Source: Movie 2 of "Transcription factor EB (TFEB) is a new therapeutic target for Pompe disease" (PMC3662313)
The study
Pompe disease is a muscle disorder in which the lysosomal enzyme acid alpha-glucosidase (GAA) is missing and glycogen accumulates in lysosomes. The authors overexpress TFEB, a regulator of lysosome biogenesis and autophagy, in diseased muscle cells and mouse muscle and examine lysosomes and autophagosomes.

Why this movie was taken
It is a control without added TFEB. Flexor digitorum brevis muscle of a 3-4 month-old GFP-LC3:GAA-/- mouse was electroporated with mCherry-LAMP1 only; 4-6 days later single live fibres were isolated and filmed by time-lapse confocal microscopy. Red: mCherry-LAMP1, lysosomes, only in transfected fibres. Green: GFP-LC3, a marker of autophagosomes, carried by all fibres of this mouse. Single panel. The printed clock runs 00:00 to 10:20, read as hours:minutes (the paper describes hours of imaging), so about 10 min per frame over 63 frames. No scale bar.

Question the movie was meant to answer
How do lysosomes and LC3-labelled structures in a Pompe fibre without added TFEB behave over time, in position, size, number and relation to each other?

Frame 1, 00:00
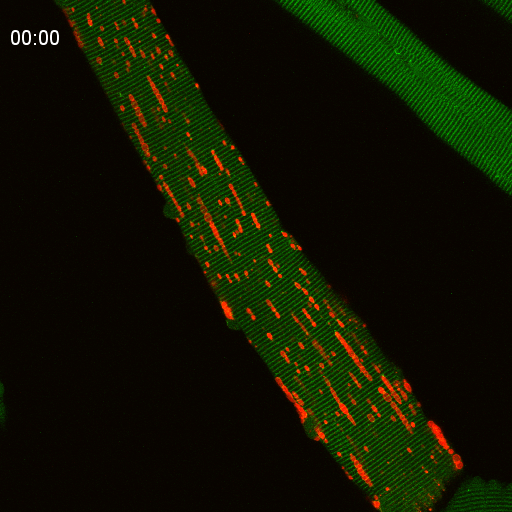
This living muscle fibre lacks acid alpha-glucosidase (GAA), the enzyme that normally degrades glycogen inside lysosomes. Autophagosomes, formed as LC3 is attached to their membranes, normally deliver cargo to lysosomes by fusion. Without GAA, glycogen remains trapped, lysosomes swell, and in other work on Pompe muscle this delivery stalls and autophagic debris builds up [PMC4135233]. With no TFEB added, the movie asks whether these lysosomes move, fuse, shrink or empty on their own.

At the start, the transfected fibre is loaded with LAMP1-positive lysosomes. Many are rounded or oval; others form rods and beaded rows parallel to the fibre axis, probably squeezed into lanes between myofibrils. Larger groups lie beneath the surface, and a few at the fibre margin show LAMP1 rims around dimmer interiors, as expected of distended vesicles with LAMP1 in their limiting membrane. The elongated profiles could be single stretched lysosomes or chains of touching ones.

GFP-LC3 lies mostly in regular cross-striations, so the contractile lattice looks ordered and most of the reporter is probably not on autophagosomes. Distinct LC3 puncta are scarce, and the LAMP1-positive areas carry on average no more LC3 signal than the sarcoplasm around them, so few autophagosomes seem to be docked yet. A neighbouring fibre without LAMP1 reporter has a lengthwise seam of disturbed striations, possibly autophagic buildup or misaligned myofibrils.

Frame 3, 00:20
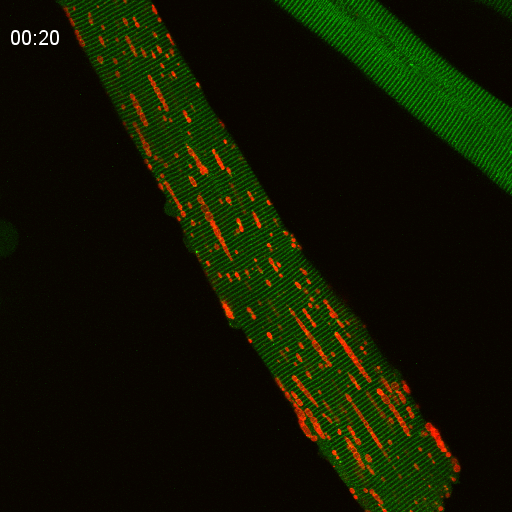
The lysosomes mostly hold their places over these 20 minutes, as expected if swollen organelles are wedged between myofibrils. In the middle of the fibre, the long LAMP1-positive rods keep their position, length and beaded outline, and none clearly empties or divides.

Toward the fibre's end, some rods fade while others appear, mostly within the first 10 minutes. Two dim segments there now read as one continuous beaded rod. That could be fusion, but the shared brightening of neighbouring profiles and the shift of this end of the fibre make a slightly different optical section more likely.

At the margin, lysosomes now outline an elongated, LAMP1-poor space where a smooth bulge without striations sat before. This is probably a cluster around a peripheral myonucleus, though a bleb is possible.

LC3 striations stay regular, so the contractile lattice survives. Isolated LC3 puncta remain few, with no traceable delivery to a lysosome, and the neighbouring fibre's seam persists.

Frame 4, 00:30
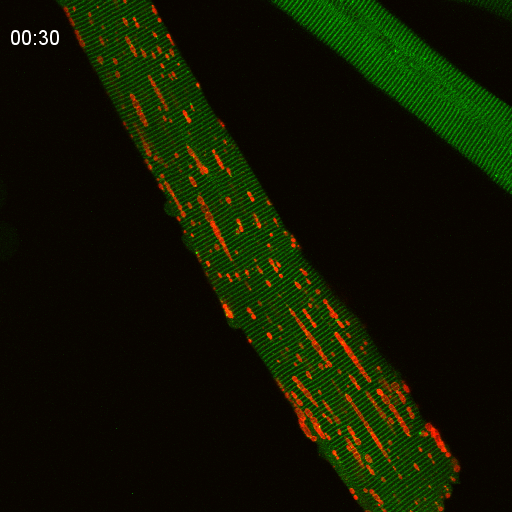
The swollen lysosomes remain parked, while a few LC3-bearing structures come into view beside them. Next to the large LAMP1-positive group at the margin near the fibre's end, a bright LC3 punctum now sits against small lysosomes where none was visible 10 minutes earlier. Another small LC3 spot touches a lysosome bordering the presumed nucleus on the opposite margin. These are probably autophagosomes that formed or moved there, or drifted into the optical section. Contact alone does not show fusion, and LC3 on an undegraded lysosome could look the same.

The long LAMP1 rods in the middle keep their length and beaded outline, with no sign of emptying. Toward the fibre's end, two faint rods between the established ones become clearer along their whole length. Lysosomes are unlikely to assemble so neatly in place within 10 minutes, so this again favours a small change in focal depth over fusion or growth. The LC3 striations remain regular.

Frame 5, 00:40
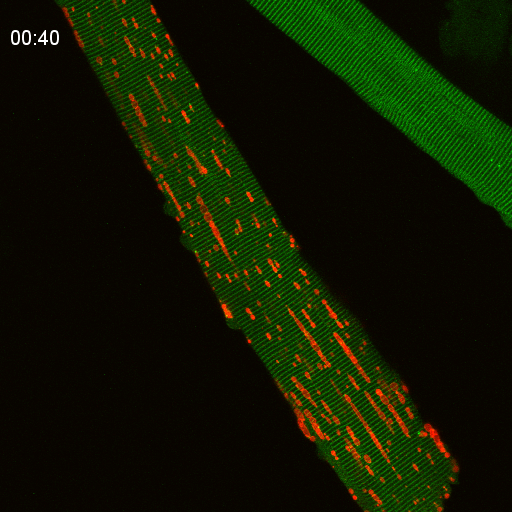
The transfected fibre's lysosomes stay parked for another 10 minutes. Rods and rounded vesicles keep their places relative to one another, and none visibly merges or empties. In the long central rod, rounded LAMP1 profiles with dimmer interiors stand out at one end. That part is probably a row of touching swollen lysosomes in good focus, rather than a rod newly breaking up.

The LC3 punctum beside the large marginal lysosome group persists without visibly merging, so contact has not led to evident delivery. The smaller spot near the presumed nucleus is dimmer but still detectable at the lysosome it touches, which could mean slow loss, movement or a slight change of focus.

The neighbouring fibre shifts bodily while its striations remain ordered and similarly spaced, so passive drift is likelier than contraction. Its seam looks less continuous and another disturbed patch appears near its edge, without massed LC3. This favours misaligned myofibrils seen in a new section over autophagic buildup, though it does not exclude it.

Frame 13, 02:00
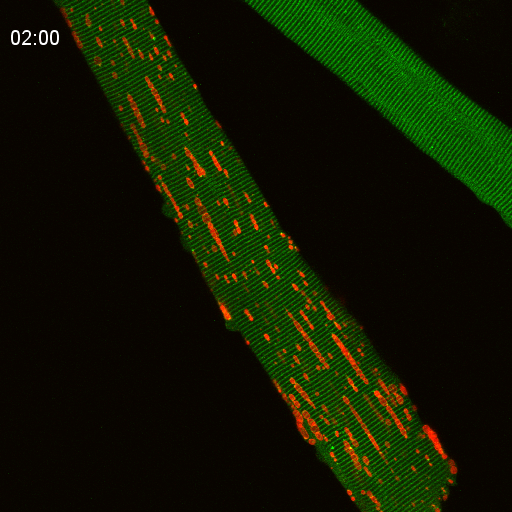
Over these 80 minutes the LC3-bearing structures turn over while the swollen lysosomes stay put. The LC3 punctum beside the large marginal lysosome group persists for roughly half an hour more, then dims and is no longer distinct. New puncta appear across the fibre: some overlap small lysosomes near the presumed nucleus, and by the end a bright one sits free of LAMP1 at that margin. These are probably autophagosomes forming, moving or being lost. The vanished punctum could have fused, with its GFP quenched by lysosomal acid, but it could equally have left the section; no delivery can be followed.

The thick LAMP1 rods keep their positions and lengths, and none clearly empties or splits. One thinner rod near the fibre's end fades while others farther up the fibre become clearer along their whole length, again favouring a changed focal plane over lysosome loss or growth. Striations stay regular, so the parked lysosomes do not reflect a collapsing fibre.

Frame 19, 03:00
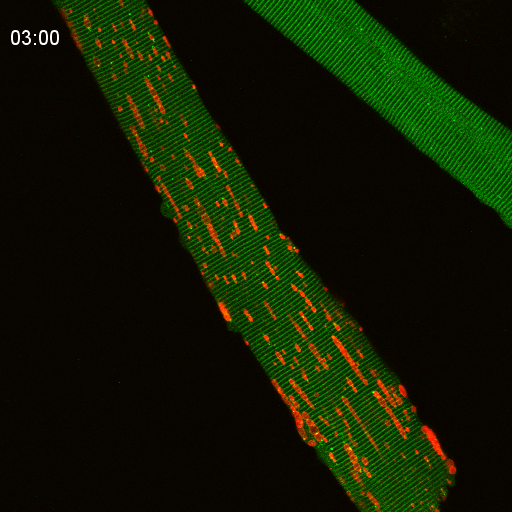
LC3-bearing structures become somewhat more numerous in the transfected fibre, while its swollen lysosomes remain parked. Conspicuous LC3 puncta rise only from about 10 to 13, but fainter ones increase more clearly, several of them on LAMP1-positive rods and on the lysosomes around the presumed nucleus. Probably more autophagosomes are forming, or more are persisting because clearance is slow; culture or imaging stress could contribute, as could a changed focal depth. The neighbouring fibre has a few small puncta, some along its seam, but no clear rise.

The bright LC3 punctum that lay free of LAMP1 dims slightly but is still there after the hour, so this probable autophagosome is neither delivered nor cleared. In the lysosome chain beside the nucleus, one vesicle now shows a dim LAMP1 centre that also excludes LC3, as a distended lysosome would.

One long, thin rod toward the fibre's end dims along its length below a rounded head that stays bright. It keeps its lane while nearby profiles brighten, so sectioning is likelier than fission. The thickest rods neither shorten nor empty.

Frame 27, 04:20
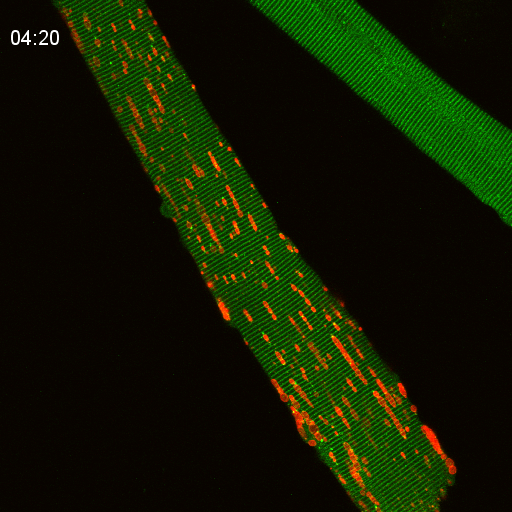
The transfected fibre still shows no sign of clearing its swollen lysosomes, and its LC3 puncta lie mostly on or against them. Their number changes little over these 80 minutes, but some become brighter and more persistent. One appears at the upper tip of the thickest LAMP1 rod by about 03:10 and brightens there up to 04:20; other rods and ovals nearby carry LC3 at their ends or edges, and a loose group of puncta gathers just beyond the presumed nucleus. These are probably autophagosomes docked at lysosomes, or LC3 persisting on poorly degraded material. None can be followed through fusion, so accumulation at the contact is as likely as delivery. The neighbouring fibre shows no matching rise.

The thickest rod keeps its place and length throughout. A long, thin rod near the fibre's end gradually fades to a short remnant, while a shorter rod in the adjacent lane becomes clearer. Slow drift in depth explains both better than emptying, although shrinkage of that rod cannot be excluded. At the nearby margin, the end of an elongated lysosome group now resolves into a rounded vesicle with a dim interior, supporting chains of touching swollen lysosomes. Striations remain regular.

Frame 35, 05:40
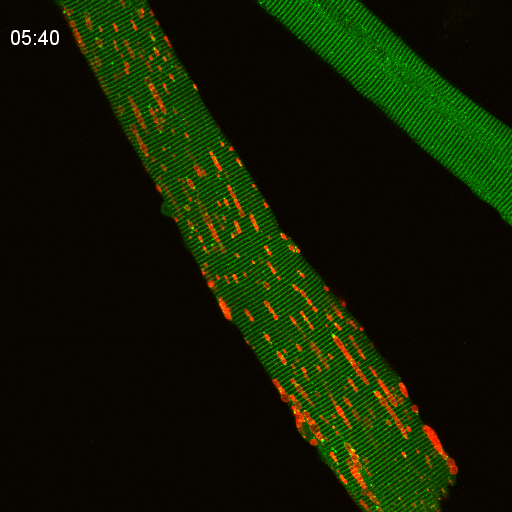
LC3 now builds up clearly on the transfected fibre's lysosomes: conspicuous puncta rise from about 13 to 25 in 80 minutes, nearly all on or beside LAMP1-positive structures. The punctum at the upper tip of the thickest LAMP1 rod, present since about 03:10, keeps brightening until about 05:30, while the rod keeps its length and place. It is probably an autophagosome held at the lysosome, or LC3 on undegraded material; hours at one contact fit slow or stalled delivery better than prompt fusion and quenching, though one optical section cannot show whether the membranes have joined. The LC3 cluster just beyond the presumed nucleus also persists, with individual puncta brightening and dimming.

In the narrower part of the fibre, one evenly labelled oval lysosome has become round, its LAMP1 centre fading and its diameter reaching about two striation spacings. Beside it, a small LAMP1 dot and the striations stay in focus, so real swelling is more likely than a new section.

Around the nucleus, the outer LAMP1 outline weakens while the adjoining chain of vesicles remains, probably a focus shift rather than lysosome loss. Striations stay regular in both fibres.

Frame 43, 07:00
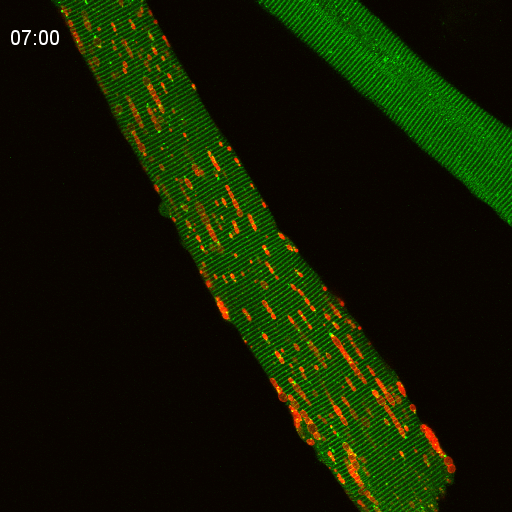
The fibre holds an LC3-positive structure against a swollen lysosome for far longer than prompt delivery would allow. The punctum at the upper tip of the thickest LAMP1 rod has now lasted nearly four hours at nearly constant brightness since about 05:30, while the rod keeps its length. An autophagosome stuck at the lysosome, or LC3 protected from degradation and acid quenching there, is more likely than a passing contact. Repeated arrivals at one site remain possible at 10-minute sampling.

The lysosome that rounded up in the narrower part of the fibre goes on widening, to about two and a half striation spacings, and its centre is now dimmer than its rim. LC3 sits at its two opposite ends. This looks like swelling with contents or water, with LAMP1 confined to the limiting membrane; a slow tilt of the vesicle through the section is the alternative.

Beyond the presumed nucleus, the brightest puncta of the LC3 cluster dim somewhat but remain. The outer LAMP1 outline there recovers only slightly, so defocus remains a guess. The neighbouring fibre now carries more and brighter puncta along its seam, making local autophagic material there more plausible. Striations stay regular, and no LAMP1 rod clearly fuses or divides.

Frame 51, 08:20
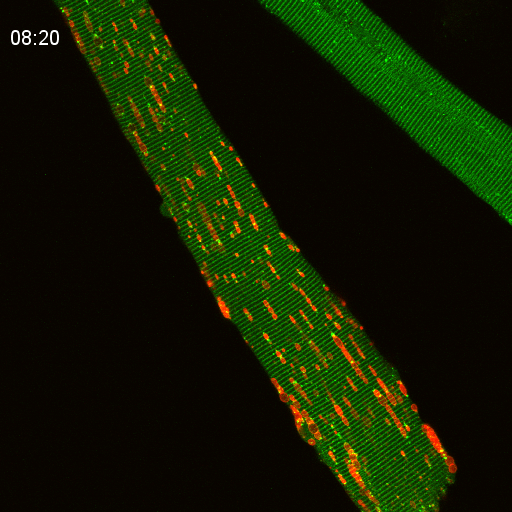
The transfected fibre now accumulates LC3 faster: conspicuous puncta rise from about 32 to 54 in these 80 minutes, still mostly on or beside LAMP1-positive lysosomes. More autophagosomes are forming, or those that reach lysosomes are not being cleared; the movie cannot separate the two. The punctum at the upper tip of the thickest LAMP1 rod, there for about five hours, is steady, with only slight frame-to-frame variation. LC3 also sharpens on neighbouring rods, while the cluster beyond the presumed nucleus fades a little, so the increase is not a fibre-wide change of focus.

Lysosomes keep their places, but some change shape. The rounded one in the narrower part of the fibre is now nearly three striation spacings wide, with a dark centre and LC3 at both ends, and the head of a nearby rod swells into a similar dim sphere. A smaller vesicle in the middle of the fibre also widens and gains LC3 around its edge. Probably these lysosomes are distending, perhaps with undegraded material brought by autophagy.

Striations stay regular in both fibres, and the neighbouring fibre's puncta also increase modestly, mainly along its seam.

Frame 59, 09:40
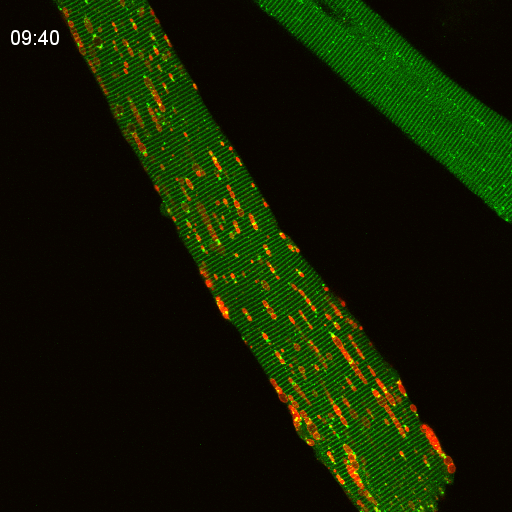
LC3 goes on accumulating on lysosomes that the fibre does not clear. Conspicuous puncta rise from about 54 to 78, and the brightest increase most. About seven in ten lie directly over LAMP1 signal, which covers only about 15% of the fibre, so LC3 gathers at lysosomes rather than being scattered. That fits docked autophagosomes, or autophagosomes already joined to lysosomes too weakly acidic or degradative to remove LC3. The punctum at the upper tip of the thickest rod stays bright, now about six and a half hours at one site.

The rods keep their lengths and lanes. The distended lysosome in the narrower part of the fibre grows only slightly more, to about three striation spacings, and its centre darkens further; the vesicle with LC3 around its edge is also wider. Nothing shrinks as a discharging lysosome should.

In the neighbouring fibre, which drifts slightly, the seam is fainter by 09:40 and striations run more continuously across it, while bright puncta persist. A dark, LC3-poor gap becomes clearer farther along, possibly a nucleus or vacuole. A changed section explains the fading seam better than repair within tens of minutes.

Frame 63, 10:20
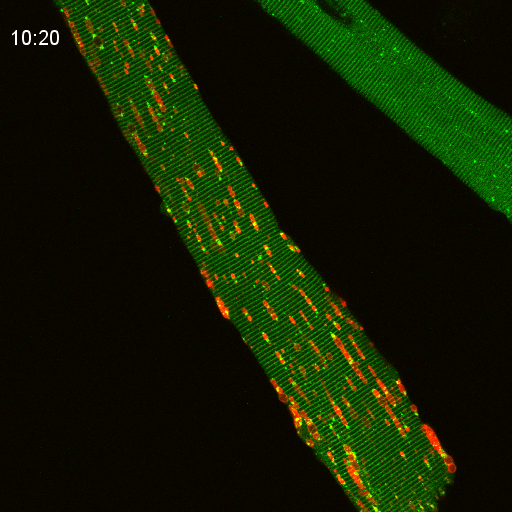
After more than ten hours the swollen lysosomes are still fixed between myofibrils, but the fibre does not end as it began. It holds about 86 conspicuous LC3 puncta against 6 at the start, mostly on or beside lysosomes, and the count is still edging up. The thickest LAMP1 rod has kept its lane and length, with LC3 at its upper tip for about seven hours. This fits glycogen that cannot be degraded without GAA, although glycogen itself is unlabelled.

The distended lysosome in the narrower part of the fibre stays about three striation spacings wide, with a dark centre, a LAMP1 rim and LC3 at both ends. LC3 also brightens in the last half hour on lysosomes beside the marginal bulge. Persistent contact without visible transfer suggests stalled delivery or undegraded LC3, but one optical section cannot exclude fusion.

The neighbouring fibre drifts slightly and keeps its LC3-poor gap. Its puncta remain bright, with more of the brighter ones, while its striations lose contrast in part of the section, probably because the focal plane has shifted there. Autophagosomes are therefore accumulating, or persisting, in this fibre too.

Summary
Muscle normally clears autophagic cargo when autophagosomes fuse with lysosomes. Without GAA, glycogen should remain trapped and keep lysosomes swollen, though glycogen is unlabelled here. From 00:00, LAMP1-positive lysosomes lie as ovals, rods and beaded rows along the fibre axis, probably confined between myofibrils, with larger groups at the margin. In the first hours, rods fade or appear along their whole length, most likely because the optical section shifts: much of the early pattern goes and later returns. From 04:20 to 10:20 the section is steadier, and most lysosomes keep their places and sizes without clear fusion, division or shrinkage. A few instead round up and widen around a dimming centre; one roughly doubles in diameter between 04:00 and 09:20.

LC3 changes most. It begins mainly in cross-striations, with about 6 conspicuous puncta in the transfected fibre. These reach about 13 by 03:00, 25 by 05:40, 54 by 08:20 and 86 by 10:20, mostly on or beside lysosomes. One stays at the tip of the thickest rod from about 03:10 to the end. The untransfected neighbour gains puncta later and more modestly, from about 05:00. Striations stay largely regular, so the lysosomes remain parked in an intact-looking contractile lattice.

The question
Partly answered. Without added TFEB, large lysosomes barely move relative to one another, and the thickest rod keeps its length; 04:20, 07:00 and 10:20 show this best. Their true number cannot be judged from one section, especially between 00:00 and 04:20. LC3 puncta increase, fastest after 07:00, and about seven in ten lie over LAMP1 signal that covers only about 15% of the fibre (compare 00:40 with 10:20). LC3 over LAMP1 areas starts no brighter than the surroundings, so this gain is not signal spilling over from LAMP1. No transfer can be followed. Stalled delivery fits, as does fusion with lysosomes unable to quench or degrade LC3; ten-minute sampling and one section cannot separate these. In the same study, another fibre without TFEB and one with TFEB also gain LC3 puncta over many hours, so the rise itself does not show what TFEB changes.

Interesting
1. LC3 puncta increase in both fibres, so LAMP1 expression alone cannot explain it. Isolation, culture or light stress may induce autophagy, or clearance may lag. I am confident of the rise in the transfected fibre, fairly confident in the neighbour, not of its cause. Test with wild-type GFP-LC3 fibres, fibres left unimaged, and LC3 flux with and without bafilomycin.

2. A few lysosomes swell visibly within hours, with LC3 at their ends or edge. They may take in undegraded cargo or water. Striations and a small LAMP1 dot beside the clearest one stay in focus, so I am fairly confident, though a tilting vesicle is possible. Test with three-dimensional time-lapse, glycogen labelling, and autophagy-deficient GAA-null fibres, where cargo-driven swelling should fail.

3. LC3 stays at one rod tip for about seven hours, but along rods in general puncta are no commoner at ends than elsewhere. The contact is durable, with no evidence of special docking ends. Poorly acidic compartments could explain it. Test with lysosomal pH probes, tandem-tagged LC3 and correlative electron microscopy. Bleaching part of a rod's LAMP1 would show whether rods are single lysosomes or chains of touching ones.

